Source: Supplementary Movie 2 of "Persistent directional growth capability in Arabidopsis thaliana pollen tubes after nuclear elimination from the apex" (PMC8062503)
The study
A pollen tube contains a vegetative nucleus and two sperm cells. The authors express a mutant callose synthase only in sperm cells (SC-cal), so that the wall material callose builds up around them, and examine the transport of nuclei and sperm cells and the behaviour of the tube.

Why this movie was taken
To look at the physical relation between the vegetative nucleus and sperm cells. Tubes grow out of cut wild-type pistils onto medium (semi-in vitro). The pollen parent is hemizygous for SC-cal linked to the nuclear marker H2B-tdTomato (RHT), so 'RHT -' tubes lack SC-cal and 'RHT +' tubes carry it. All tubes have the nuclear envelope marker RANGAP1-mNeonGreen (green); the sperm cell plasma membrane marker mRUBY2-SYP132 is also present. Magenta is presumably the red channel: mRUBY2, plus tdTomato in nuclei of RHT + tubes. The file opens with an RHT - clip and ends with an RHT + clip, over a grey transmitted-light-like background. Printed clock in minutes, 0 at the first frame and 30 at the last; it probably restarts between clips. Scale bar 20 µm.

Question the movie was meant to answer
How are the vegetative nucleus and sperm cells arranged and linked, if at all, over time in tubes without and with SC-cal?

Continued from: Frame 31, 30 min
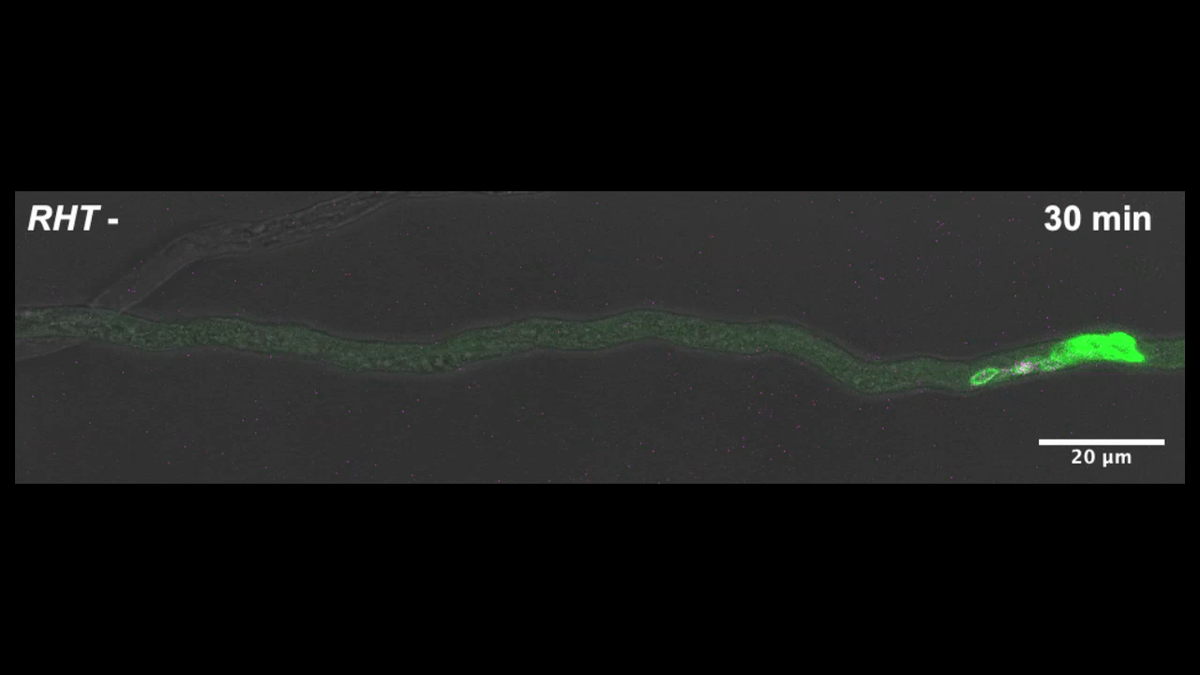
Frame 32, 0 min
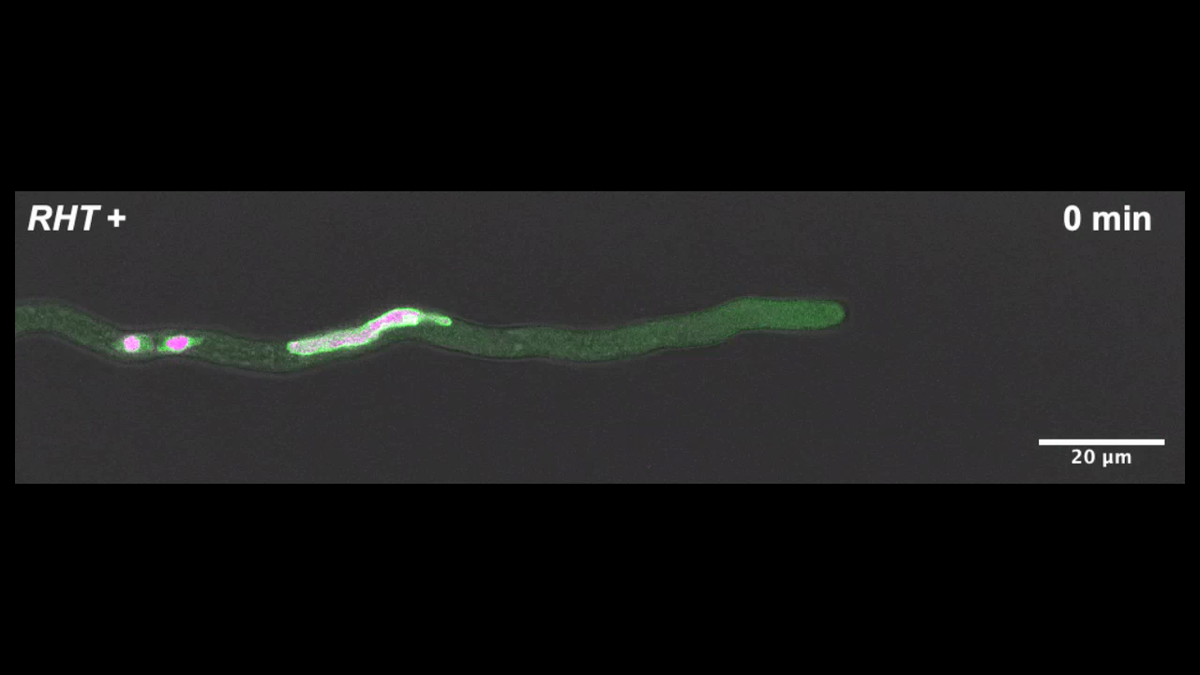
This is a different tube, one carrying SC-cal, and its vegetative nucleus still leads a tandem sperm pair, but the two are farther apart than at any point in the control. H2B-tdTomato fills the vegetative nucleus inside its RANGAP1-marked envelope and confirms the genotype. About 14 µm of tube separates the nucleus's rear from the front sperm cell, against a maximum of roughly 9 µm before, and no strand is resolved across it. Callose around the sperm cells may have weakened or broken the link, or slowed their transport. A very thin strand could still be there, since SYP132 is hard to distinguish from the tdTomato signal.

The nucleus is about 27 µm long with a thin forward beak, so it is probably still being pulled from the front without sperm cells close behind. It lies about 63 µm behind the tip, farther than at the control's start. The sperm nuclei are compact and about 7 µm apart. RANGAP1 signal, weaker than on the vegetative nucleus, fills the sperm cell bodies beside them, and a thin dark seam divides the two cells. No SYP132 band marks that junction as in the control, though display set for bright tdTomato may hide it. Callose itself is unlabelled, and one frame cannot show whether the gap is permanent or a passing stretch.

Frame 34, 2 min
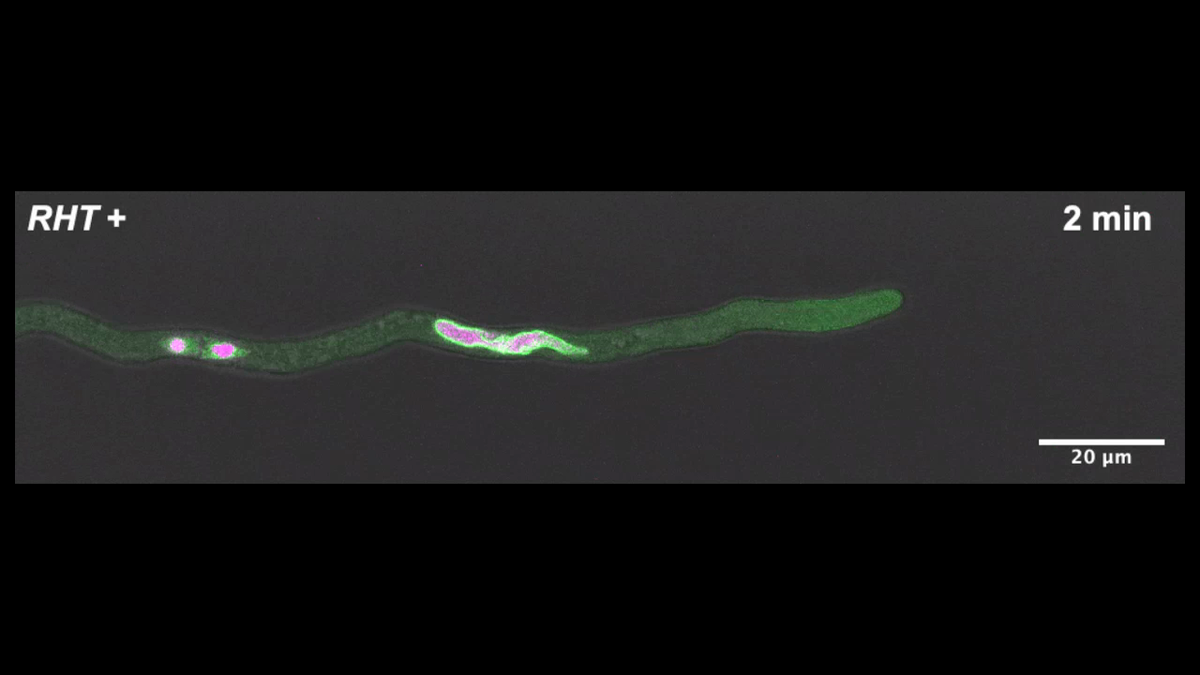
The vegetative nucleus is running ahead without the sperm cells, so in this SC-cal tube the two now appear uncoupled. The gap widens from about 14 to 23 and then 30 µm, more than three times the control's maximum. No strand is resolved across it; the front sperm cell's short forward taper ends within a few micrometres. This argues against the gap being a brief stretch of a normal link, though a very thin thread or a later catch-up is not excluded.

The nucleus moves like an inchworm. Its rear first advances about 15 µm, compacting it into a lobed body with a faint forward extension; its front then shoots ahead over 15 µm, restoring a beaked shape about 24 µm long. Its contraction and forward pull therefore need no sperm cells close behind.

The sperm cells remain paired and are not stuck, gaining about 6 µm and then only 1 µm. Callose may hinder their transport, or losing the link may deprive them of towing. The tip grows at nearly 5 µm/min, as in the control.

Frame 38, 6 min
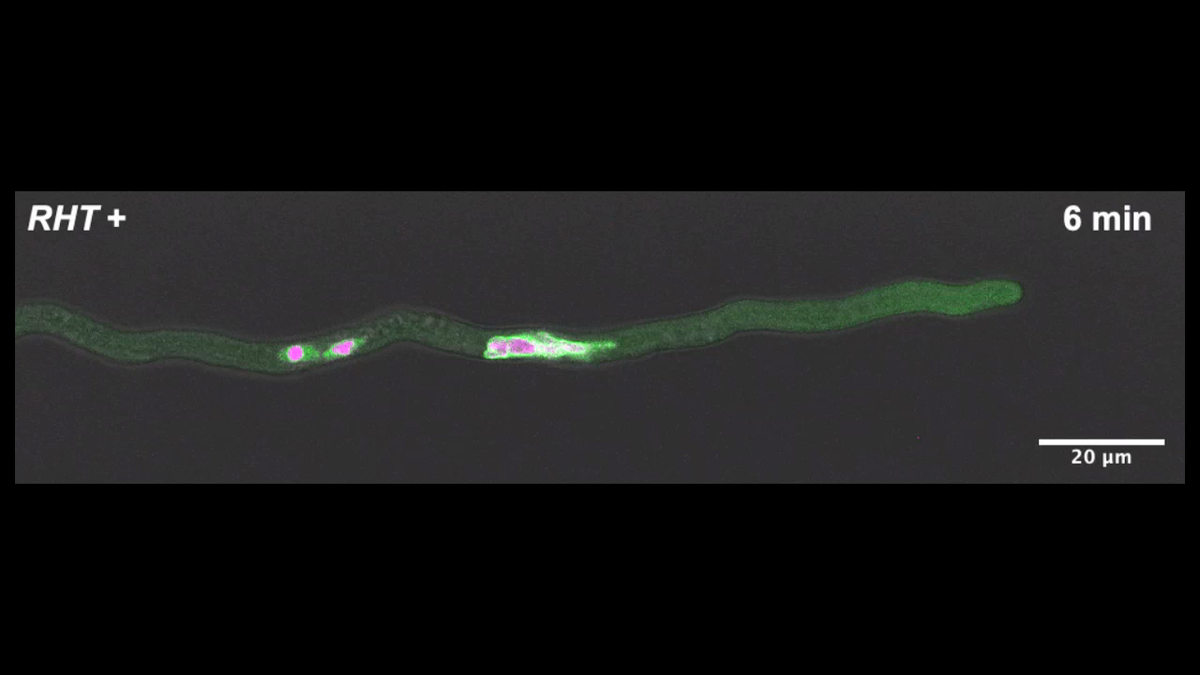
The sperm cells are still transported forward without any visible link to the nucleus, so SC-cal has not immobilised them. They gain about 19 µm in 4 min, matching tip growth and similar to the control, in bursts of about 4-8 µm with a near standstill from 4 to 5 min. This weakens my earlier suggestion that callose hinders their transport. They stay paired, their nuclei a constant 7-8 µm apart.

The vegetative nucleus first slides back about 3 µm while the sperm cells advance, so neither a tow nor a uniform flow explains both movements. Its front buds and forks at 3-4 min, perhaps pulled at several sites, then retracts about 5 µm while its rear holds. The gap therefore shrinks from about 30 to 18 µm, still twice the control's maximum, with no strand resolved.

From 5 to 6 min both surge 7-9 µm. Across so wide a gap, shared motor activity or flow is likelier than tethering, which cautions against reading parallel movement in the control as coupling.

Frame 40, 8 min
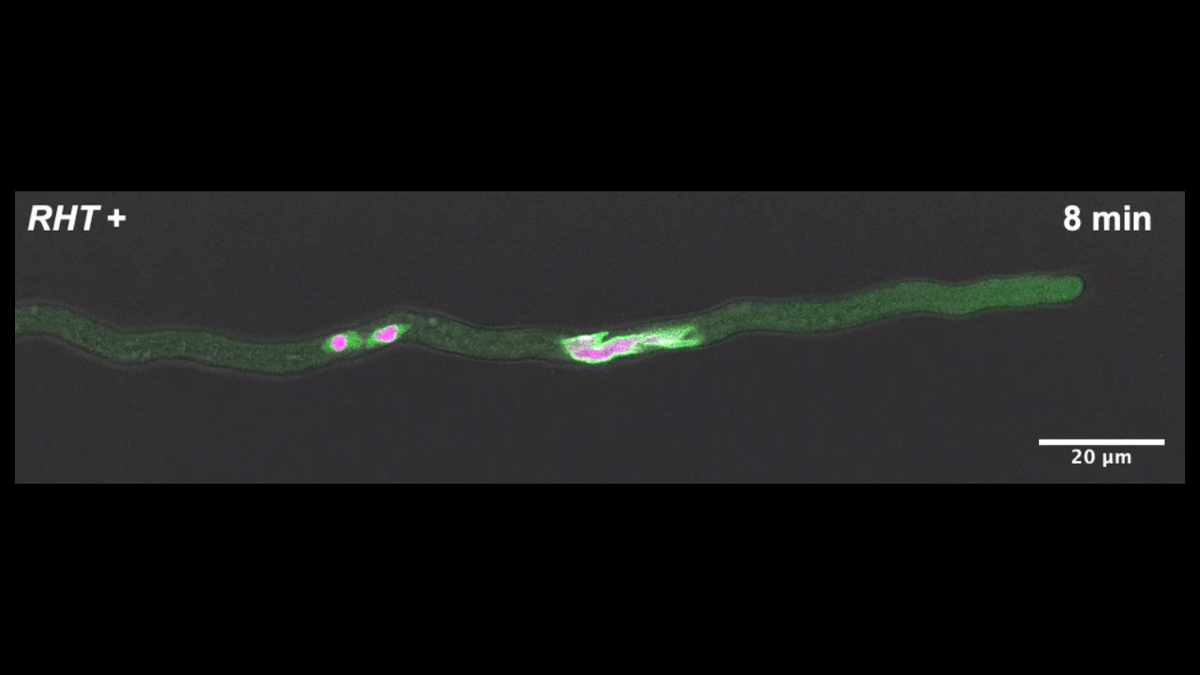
The vegetative nucleus keeps advancing while the sperm cells pause and restart on their own schedule, so the joint surge at 5-6 min did not mark a restored link. The nucleus moves about 6-7 µm/min throughout. The sperm pair gains only 1-2 µm in the first minute, then nearly 6 µm in the second. The gap therefore reopens from about 19 to 23-24 µm, with no strand resolved across it. The similar speeds in the last minute again suggest shared flow or motor activity rather than towing. The sperm nuclei stay about 8 µm apart, so the pair itself holds together.

The nucleus stays about 22 µm long but remodels its outline. Its thin beak broadens by 7 min; by 8 min its front is forked and a forward-pointing barb projects from its rear half. This strengthens the guess that motors pull its envelope at several sites, perhaps along separate cytoskeletal tracks. The tip still grows at nearly 5 µm/min, so growth continues despite the separation.

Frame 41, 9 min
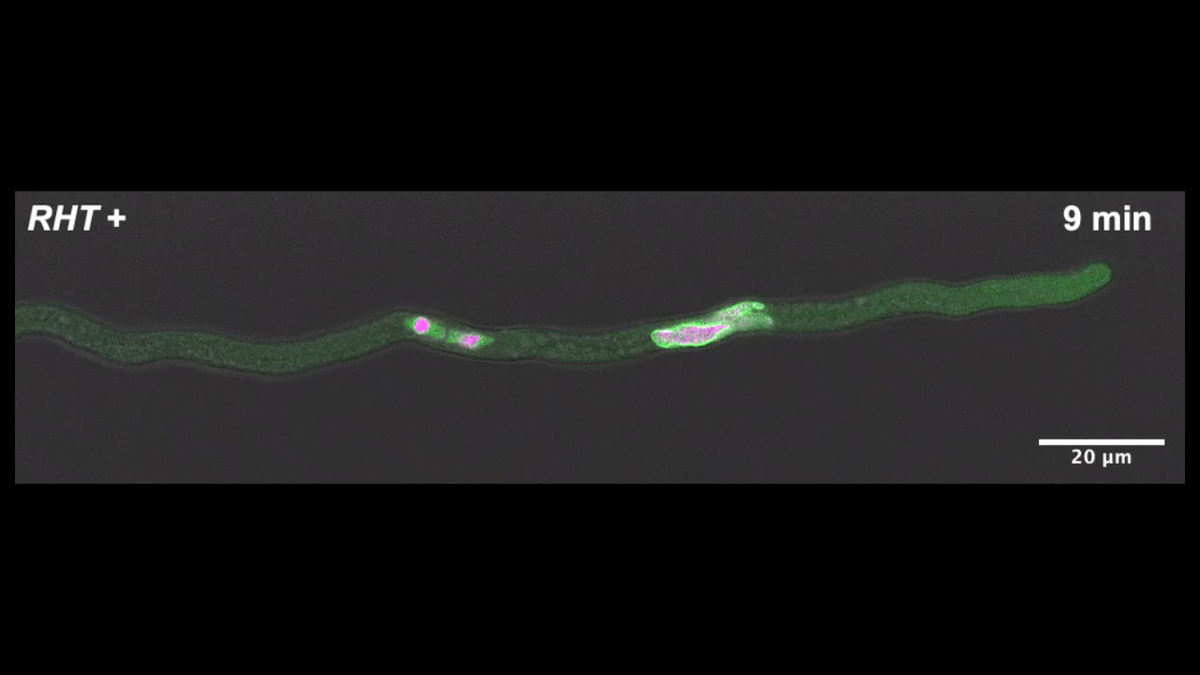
The nucleus and sperm cells surge forward together without visible contact, so nearly matched movement here does not require a short tether. In one minute the sperm pair travels about 13-14 µm, its fastest run in this tube so far, passing the bend where it had lain. The vegetative nucleus's rear gains about 14 µm and its front about 12 µm. The gap stays near 25 µm with no strand resolved across it. A common burst of motor activity or cytoplasmic flow is the likeliest cause; an unseen thread cannot be excluded. The sperm nuclei stay about 8 µm apart, so the pair remains intact despite SC-cal.

The nucleus shortens from about 22 to 19 µm. Its rear barb disappears, leaving a smooth, rounded end, while its front remains divided. H2B signal is concentrated in the rear body, so the front lobes may be envelope drawn out ahead of most chromatin, though focus could contribute. The tip grows only about 4-5 µm, so the nucleus closes to about 54 µm behind it.

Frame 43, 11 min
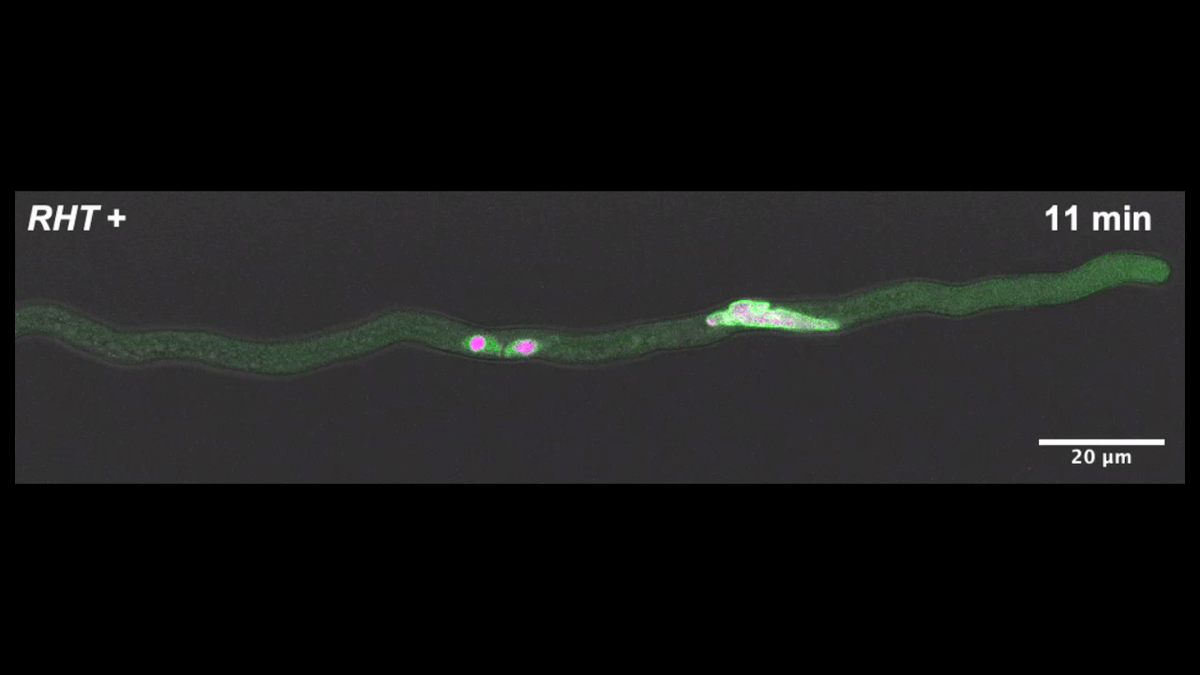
The vegetative nucleus stalls and then surges while the sperm cells keep moving, so the joint run at 8-9 min again proves temporary and the two are transported on separate schedules. From 9 to 10 min the nucleus slips back 1-2 µm as the sperm pair advances about 5 µm, narrowing the gap from 25 to 20 µm. The nucleus then jumps 10-12 µm, the sperm cells gain only about 4 µm, and the gap returns to about 26 µm with no strand resolved. The sperm nuclei stay just under 8 µm apart throughout.

H2B signal now runs through a narrow neck into the front lobe, then spreads along a single long forward taper, so chromatin follows the envelope forward; the chromatin-poor front lobes at 9 min were transient or partly out of focus. By 11 min the nucleus also trails a small, H2B-containing knob. With no visible sperm cell link behind it, a drawn-out rear is not by itself evidence of tethering in the control. Tip growth continues at 4-5 µm/min.

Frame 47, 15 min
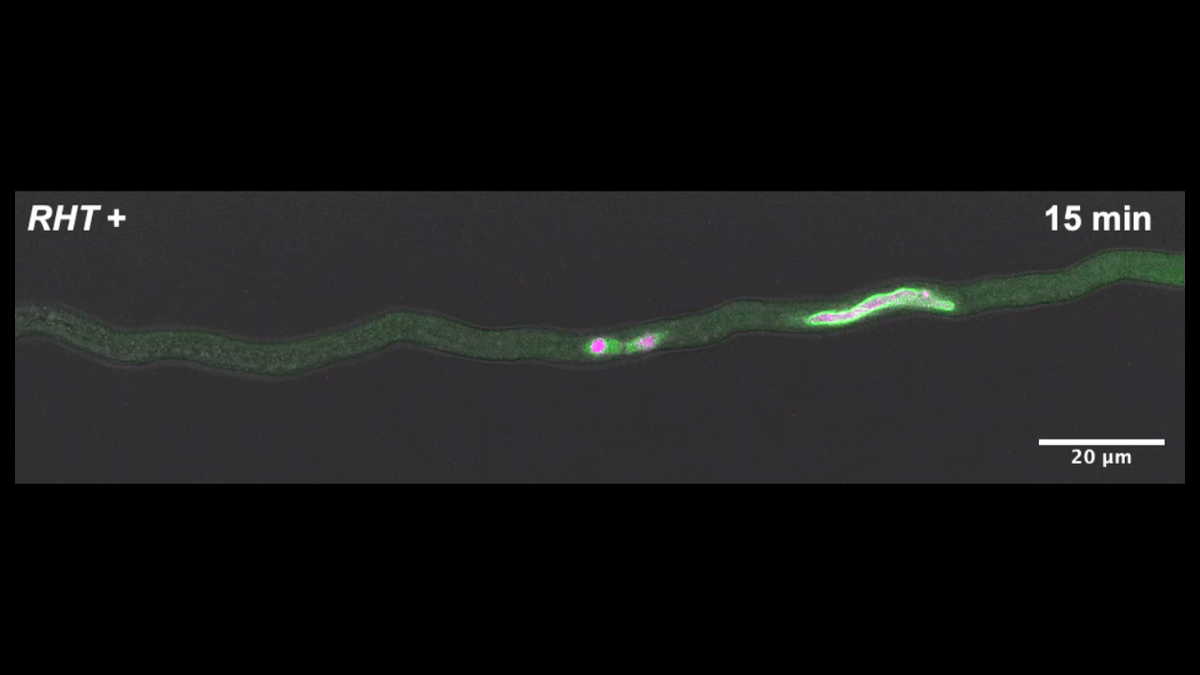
The sperm cells and vegetative nucleus now take turns moving, the clearest evidence yet that they are transported separately in this SC-cal tube. The nucleus advances 5-6 µm, opening the gap to about 32 µm at 12 min, then slides back 3-5 µm, while the sperm pair scarcely moves; in the control, larger retreats were shared. From 13 to 14 min the sperm cells run about 14 µm while the nucleus's rear holds still, cutting the gap from about 27 to 12-13 µm. The nucleus's rear then jumps about 13-15 µm against the sperm cells' 5 µm, reopening it to about 20-22 µm. The gap stays beyond the control's maximum with no strand resolved, and the sperm nuclei remain just under 8 µm apart.

The nucleus's rear draws out as it slides back, so motors may pull its envelope in both directions. With the rear held and the front advancing, it stretches to about 28 µm and kinks; release of the rear then shortens it to 24 µm. The tip leaves view after 11 min, so growth cannot be followed.

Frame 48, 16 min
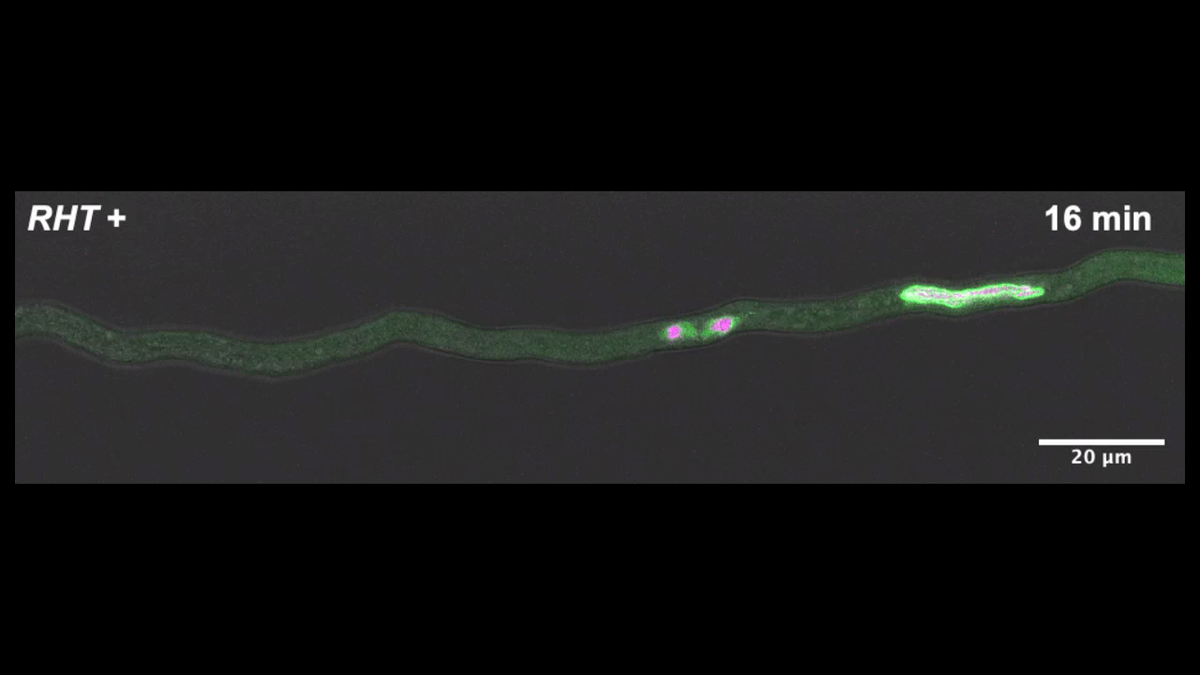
The nucleus and sperm cells surge forward in the same minute, yet they still separate slightly, so a common driver probably acts on both without tying them together. The sperm pair runs about 12 µm, while the vegetative nucleus gains about 15 µm at its rear and 14 µm at its front, widening the gap from about 22 to 25 µm. As at 5-6 and 8-9 min, a tube-wide burst of motor activity or cytoplasmic flow could explain this, layered on the independent movements seen at 11-15 min. RANGAP1 signal forms only a faint, short taper ahead of the front sperm cell, with no strand resolved to the nucleus. The sperm nuclei stay just under 8 µm apart.

The nucleus keeps its length of about 23 µm but reverses its taper: the drawn-out rear fills into a broader body, while the kinked front straightens and narrows, with H2B-marked chromatin extending well into it. Backward pull has probably eased and forward pull now dominates.

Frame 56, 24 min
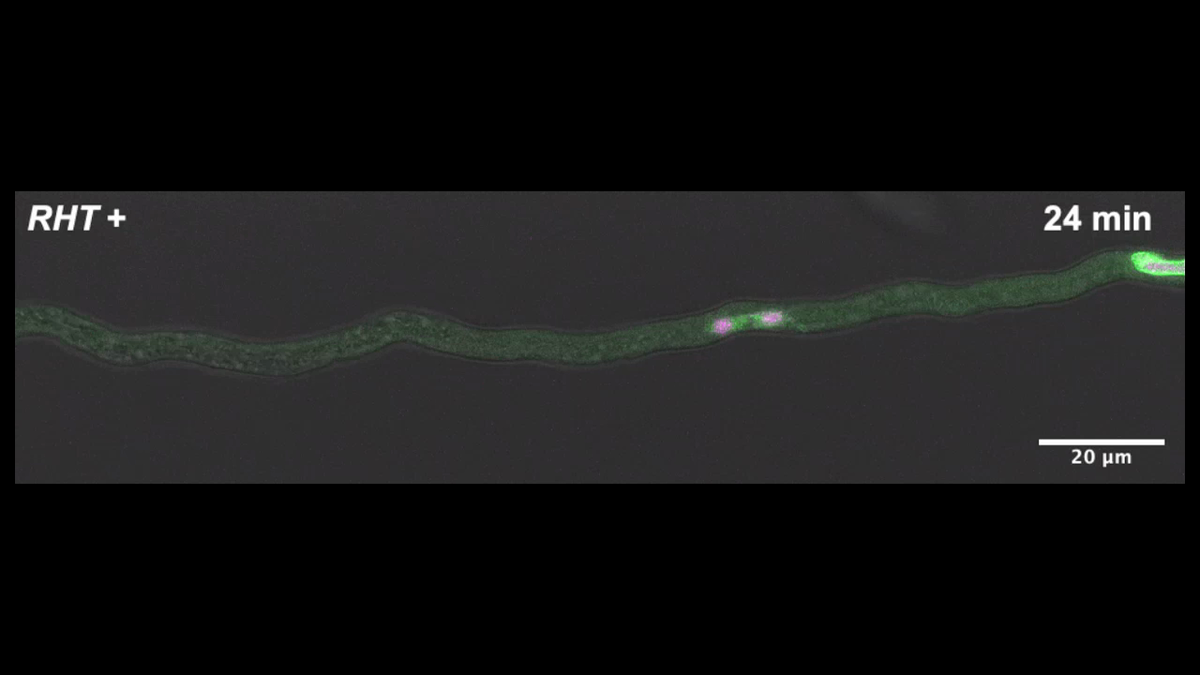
The vegetative nucleus now leaves the sperm cells far behind, so in this SC-cal tube the two differ in average transport as well as timing. From 16 to 17 min the nucleus slides back about 9-12 µm and the sperm pair only 2-3 µm. This partly shared retreat without a visible link weakens the control's joint reversals as evidence of coupling. The nucleus then regains its ground and accelerates, its rear advancing about 19 µm from 21 to 23 min, while the sperm cells barely move until 22 min. They then restart, gaining about 3 µm and, in the last minute, about 5 µm, roughly matching the nucleus only then.

The gap dips to about 19 µm, then grows to roughly 55-57 µm with no strand resolved, making a normal tether very unlikely. The sperm cells average only 1 µm/min, which revives the possibility that callose or loss of nuclear contact impairs their transport. Their nuclei remain about 8 µm apart. The nucleus's rear tapers at 19-21 min without a sperm cell attached, so cytoskeletal pull or drag probably shapes it.

